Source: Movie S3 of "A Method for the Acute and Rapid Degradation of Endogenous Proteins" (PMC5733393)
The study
The authors develop Trim-Away, a method meant to remove unmodified endogenous proteins from mammalian cells. An antibody against the target is introduced together with TRIM21, a ubiquitin ligase that binds the Fc part of antibodies. They test it on different proteins and cell types, including mouse oocytes and eggs.

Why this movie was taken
It tests the method on a long-lived protein, Rec8, a subunit of the cohesin complex that is associated with chromosomes. Mouse oocytes overexpressing mEGFP-TRIM21 (not shown) were allowed to reach metaphase II arrest, then microinjected with control IgG (left panel) or anti-Rec8 antibody (right panel). Chromosomes are labelled with H2B-mCherry, shown in grey. The two panels share one printed clock, in minutes; in the matching figure, time is counted from microinjection. The usable frames run from 5 to 32 min, 10 frames, so about 3 min apart if evenly spaced. No scale bar is visible in the frames provided.

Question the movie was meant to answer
Does the arrangement or appearance of the chromosomes change over time after injection of anti-Rec8 antibody, compared with control IgG, and if so, when and how?

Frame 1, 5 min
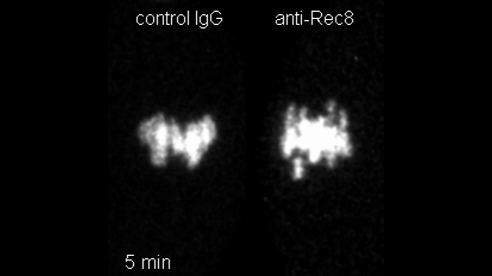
Each egg is arrested in metaphase II, with its chromosomes held at the spindle equator while microtubules (unlabelled here) pull sister kinetochores toward opposite poles. From other work, the sisters resist this pull through Rec8-cohesin that survives mainly around the centromeres, because separase cleared the arms in anaphase I. This Rec8 is loaded before birth and barely renewed, so blocking its synthesis in the egg would not remove it. The arrest normally lasts until fertilization, when the APC/C frees separase to cut Rec8. The experiment bypasses that switch: anti-Rec8 antibody should recruit TRIM21, which would send Rec8 to the proteasome. If Rec8 alone holds the sisters together, they should part without egg activation; control IgG tests for effects of injection and TRIM21.

At 5 min, H2B-mCherry shows the chromosomes of both eggs still gathered in one plate, with no two separated sets. The control plate is compact, with a gap in its middle. The anti-Rec8 plate is more ragged: thin arms project from both faces and one short rod lies just off one face. These could be protruding arms, a poorly aligned chromosome or the first loosening of cohesion; without a pre-injection frame, I cannot tell. The saturated centre hides individual sisters.

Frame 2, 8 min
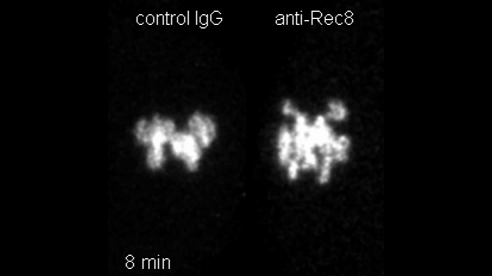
The anti-Rec8 egg is losing the tight order of its metaphase plate, as expected if cohesion is starting to fail, though the frame does not prove it. The solid chromosome mass of 5 min has begun to open: darker gaps now outline rods and clumps around its margins, and one clump hangs off one face by a thin connection. A dense core still joins all the chromosomes. They reach less than a tenth farther along the presumed spindle axis than before, so the main change is loosening within the group. The rod that projected at 5 min has not advanced and now has a similar neighbour on the same face, so it was not simply leaving the plate.

Without enough Rec8, sister kinetochores could no longer resist each other's pull, and single chromatids would probably drift on whichever microtubules hold them. Two clean sets, as in anaphase, are not visible. Whole chromosomes losing alignment, or a tilt of the spindle, could look similar, because sisters cannot be paired here.

The control chromosomes shift and their outline changes, but they stay in one compact group, so ordinary movement accounts for some reshaping but not this much loosening.

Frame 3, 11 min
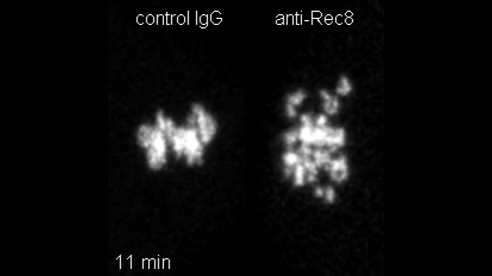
The anti-Rec8 egg's chromosomes are now being pulled apart toward both poles, the strongest sign so far that sister cohesion is failing. In about 3 min the H2B-mCherry mass has lengthened roughly one and a half times along the presumed spindle axis, yet is no wider. Three pieces lie clear of the mass on one side and a small pair on the other, and a dimmer zone begins to divide the main mass. Spread to both sides makes a tilted spindle or a few misaligned chromosomes less likely than at 8 min.

Probably enough Rec8 has gone that microtubule tension, already present at metaphase, separates sisters without separase. Many chromosomes remain between the outliers, so release looks uneven, perhaps because centromeres keep different amounts of Rec8. An early, disordered anaphase from egg activation remains possible; Rec8 itself is not imaged.

The control chromosomes reshape slightly but stay together, so injection and TRIM21 alone do not cause this.

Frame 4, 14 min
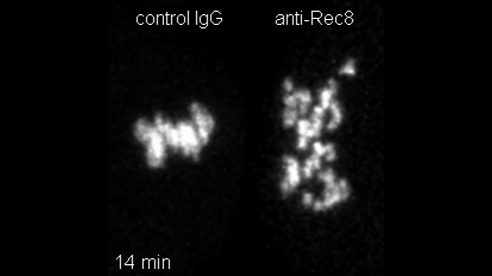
The anti-Rec8 egg's chromosomes have now nearly divided into two loose groups of roughly similar size, as expected if most sister chromatids have lost cohesion and been pulled toward opposite poles. The dense band of H2B-mCherry still spanning the middle at 11 min has broken up, leaving a narrow, slanting gap near the equator that dimmer chromosome signal still bridges at one point. That bridge could be sisters not yet parted or simply bodies overlapping. Whole chromosomes slipping off the plate would be less likely to fill both halves so evenly, although sisters still cannot be paired.

The separation remains uneven. The leading piece on one side has moved farther poleward, while bright clumps linger beside the gap and others spread along the spindle axis. A normal anaphase would usually carry two tighter, more synchronous sets. This scatter favours premature cohesin loss, probably with high Cdk1 activity keeping kinetochore attachments unstable, but does not exclude egg activation.

The control chromosomes remain in one compact plate, so their sisters apparently still resist spindle tension.

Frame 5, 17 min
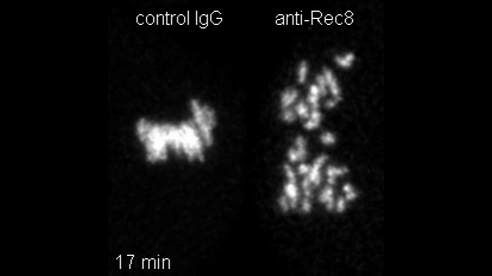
The anti-Rec8 egg's chromosomes are now breaking up into small individual bodies, many probably single chromatids, while their spread toward the poles slows. The clumps of 14 min have resolved into short rods and dots with dark space between them, and the gap near the equator is clearer. The overall span has grown only slightly, perhaps because the leading chromatids are nearing the poles (not imaged). Most sisters have therefore probably lost their linkage, though they still cannot be paired.

One small body lies alone in the gap and a clump lingers beside it. They could be late-separating sisters, or chromatids whose microtubule attachments keep changing. Neither group has tightened as it usually would in anaphase II, which further favours cohesin loss in an egg still under metaphase conditions; egg activation is now less likely but not excluded.

The control plate changes outline but holds together, so its sister cohesion appears intact.

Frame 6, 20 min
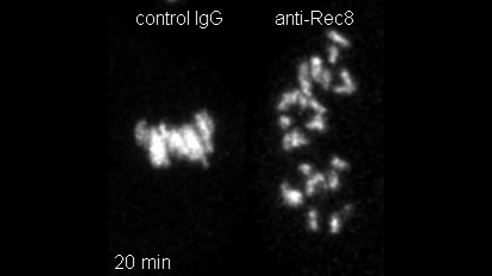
The anti-Rec8 egg's chromosomes are again moving poleward while scattering along the spindle axis, so the slowing at 17 min was only a pause. Their overall span has grown by about a quarter, with little change in width: two rods now lead on one side and a couple of small bodies on the other. The equatorial gap no longer holds a lone body, but I cannot tell which side that body joined.

Each group has stretched out rather than tightened. This fits chromatids moving individually, probably because single kinetochores without a sister to pull against form unstable attachments. The balance has also flipped: the group that held more H2B-mCherry at 17 min has lost about half its signal, while the other has gained about a quarter. Chromatids crossing the equator, or the gap shifting past a clump that hardly moved, could account for that gain but for less than half of the loss. The egg's total H2B-mCherry signal has fallen by about 15% while the control's is steady, so some chromatids have probably left the imaged volume.

The control chromosomes shift slightly within one plate, so their cohesion still appears to withstand spindle tension.

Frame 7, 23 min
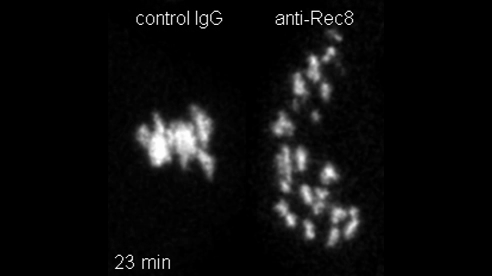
The anti-Rec8 egg's chromatids are reshuffling along the spindle rather than travelling steadily to the poles. The imbalance seen at 20 min has reversed: the fuller group has thinned to a few bodies, and the sparser one now holds about two thirds of the H2B-mCherry and more separate rods. Rods lie lengthwise where the gap was at 20 min, but the two groups are still parted: a narrow empty band now crosses between them, nearer the thinned group's pole. The overall span has grown only slightly. In anaphase II, separated sets would normally stay apart and tighten. Here single chromatids probably lose and regain microtubules, because without a sister to pull against, their attachments create no stabilizing tension. In fly embryos, isolated chromatids do cycle through attachment and detachment in this way [PMC6168270]. This further weakens egg activation as the explanation.

Total H2B-mCherry is nearly unchanged since 20 min, so a redistribution within the imaged volume fits better than simple loss. Individual bodies cannot be followed across 3 min, however, and a moving spindle or a balanced exchange of chromatids in and out of focus could shift the balance too.

In the control egg, one rod now projects from the plate's edge but still touches it. The chromosomes remain a single group, so this looks like ordinary plate movement with cohesion intact.

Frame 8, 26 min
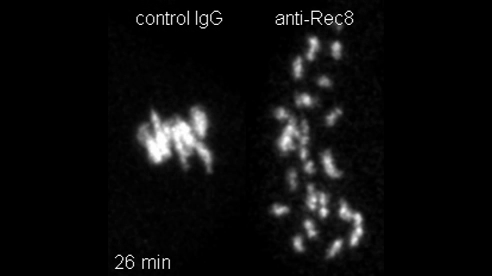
The anti-Rec8 egg's chromatids no longer form two groups: they now lie along almost the whole presumed spindle axis, with rods and a bright clump filling the equatorial region. The outermost bodies have still edged poleward on both sides, so the span has grown slightly while the middle refilled. Two neighbouring rods on one side appear to have kept their arrangement as they moved outward, though matching them across 3 min is tentative. Such mixed behaviour fits chromatids pulled individually by unstable attachments, and fits poorly with anaphase II, in which the two sets would normally stay apart and tighten.

Roughly twenty bodies can be resolved, against 40 chromatids expected in a mouse egg. Some must overlap, remain paired or lie outside the imaged volume, so my earlier reading of many bodies as single chromatids is not proven by their number.

The control chromosomes barely change, holding one plate, so the scatter still depends on anti-Rec8 antibody.

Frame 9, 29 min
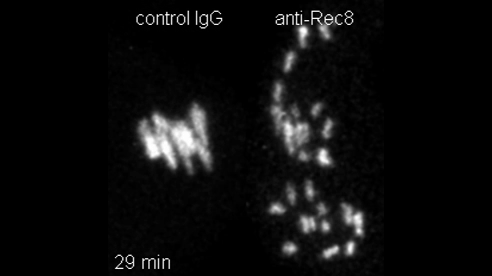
The anti-Rec8 egg's chromatids keep moving, but unevenly along the spindle. The three leading rods on one side appear to have advanced poleward in roughly the same arrangement, the front two by more than the third, while the outermost bodies on the other side have barely moved. That is not simple drift of the whole spindle, but local bending or elongation could contribute. The overall span has hardly grown, so this interval is mostly rearrangement inside it. The leaders now lie partly behind the printed label, so their exact reach is uncertain, but they remain inside the imaged area.

A dark gap has reopened, so the filled middle at 26 min was temporary. It lies off-centre, however, and a bright clump still sits near the middle of the span, unlike two clean anaphase sets. Several rods now line one flank end to end along a curve, perhaps following the spindle's outer microtubules. The space beside them has emptied; whether its bodies moved inward or left focus is unclear.

The control chromosomes form neat parallel bars within one plate, consistent with sisters still joined and under tension.

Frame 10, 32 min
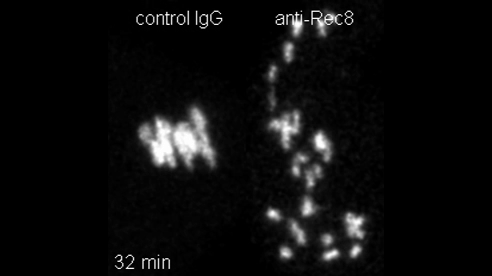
The anti-Rec8 egg's chromatids still do not settle into two sets, as expected if they are pulled singly while the spindle stays in a metaphase-like state. The gap of 29 min has refilled with small bodies, so it was temporary. Along one flank, rods behind the leaders appear to have moved poleward and partly caught up, while the outermost bodies on the other side again barely moved, perhaps held near their pole. Two neighbouring rods there now form a four-lobed body; they could be two chromatids lying together or a chromosome still joined, so complete sister separation is not shown.

The control chromosomes shift within one plate, so cohesion appears to hold throughout.

Overall, the anti-Rec8 plate loosened by 8 min, spread poleward by 11, split roughly in two by 14, then scattered. This supports Rec8 being needed to hold sisters together, although Rec8 loss is inferred and only one egg per condition is shown.

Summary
In metaphase II eggs, Rec8-cohesin, from other work retained mainly around centromeres [PMC8629431] and not detectably renewed during the oocyte's long arrest [PMC4791431], lets sister chromatids resist spindle pull until separase cuts it after fertilization. Trim-Away should bypass separase by sending antibody-bound Rec8 to the proteasome. At 5 min the anti-Rec8 egg still held one plate, though a ragged one. The plate loosened by 8 min, and at 11 min chromosomes were being pulled toward both poles. By 14 min they formed two loose groups of similar size, still bridged at one point and clearly parted by 17, as expected if most sisters had separated. The groups then failed to tighten: individual bodies spread along the presumed spindle axis, the balance between halves flipped at 20 and again at 23 min, the dividing gap shifted at 23, and the middle refilled at 26 and 32 min. By 32 min the chromosomes spanned roughly three times their original axial length. This scatter probably reflects single chromatids with unstable attachments in an egg still in a metaphase-like state. The control egg's chromosomes shifted but stayed in one plate throughout.

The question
Yes. Chromosome arrangement changes after anti-Rec8 injection but not, beyond ordinary plate movement, after control IgG. Loosening is visible at 8 min, clear poleward spread at 11, a near-complete split at 14, and scatter of small bodies from 17 to 32. Appearance changes too, from a fused mass to separate rods and dots. The movie answers this clearly for these two eggs; the 5 and 11 min frames against 20, 26 and 32 show it best. It only partly answers why. Rec8, kinetochores and spindle are not imaged, sisters cannot be paired, egg activation is not formally excluded, and a ragged plate at 5 min with no earlier frame leaves the onset uncertain. A drop of about 15% in total H2B-mCherry at 20 min, absent from the control, suggests some chromatids left the imaged volume, so later counts are incomplete. In separate work, degrading tagged Rec8 by a nanobody form of Trim-Away in metaphase II eggs also separated and scattered sisters, but only up to four chromatids in 1.5 h [PMC12618256]; the response here looks faster and more extensive.

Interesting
1. The chromosomes split into two groups before they mixed. Sisters may first follow their existing bipolar attachments, after which Aurora kinases destabilize the tensionless kinetochores; in fly embryos, isolated chromatids cycle through attachment and detachment driven by error correction [PMC6168270]. Confidence is moderate, because bodies could not be tracked. Fast imaging of labelled kinetochores, with and without Aurora B/C inhibition, and a cyclin B or securin reporter to exclude activation would test this.

2. The spread kept lengthening to 32 min, fast until 20 min (about 2.5 times the starting length) and slowly afterwards, as if approaching a limit. Chromatids may be nearing spindle poles, or the spindle may elongate without sister linkage restraining it. Confidence in the lengthening is high, though the printed label hides part of the leading end; confidence in either cause is low. Labelled tubulin and pole markers would distinguish them.

3. Separation was uneven: outliers left by 11 min while clumps persisted, and a four-lobed body at 32 min might be a still-joined chromosome. Residual Rec8 or DNA entanglement could differ between chromosomes; in fly embryos, sisters part only once more than about 80% of cohesin is lost [PMC6168270], so small differences in residual Rec8 near a threshold could stagger release. Confidence is low, since overlap looks similar. Chromosome spreads stained for Rec8 and centromeres at successive times would test this.

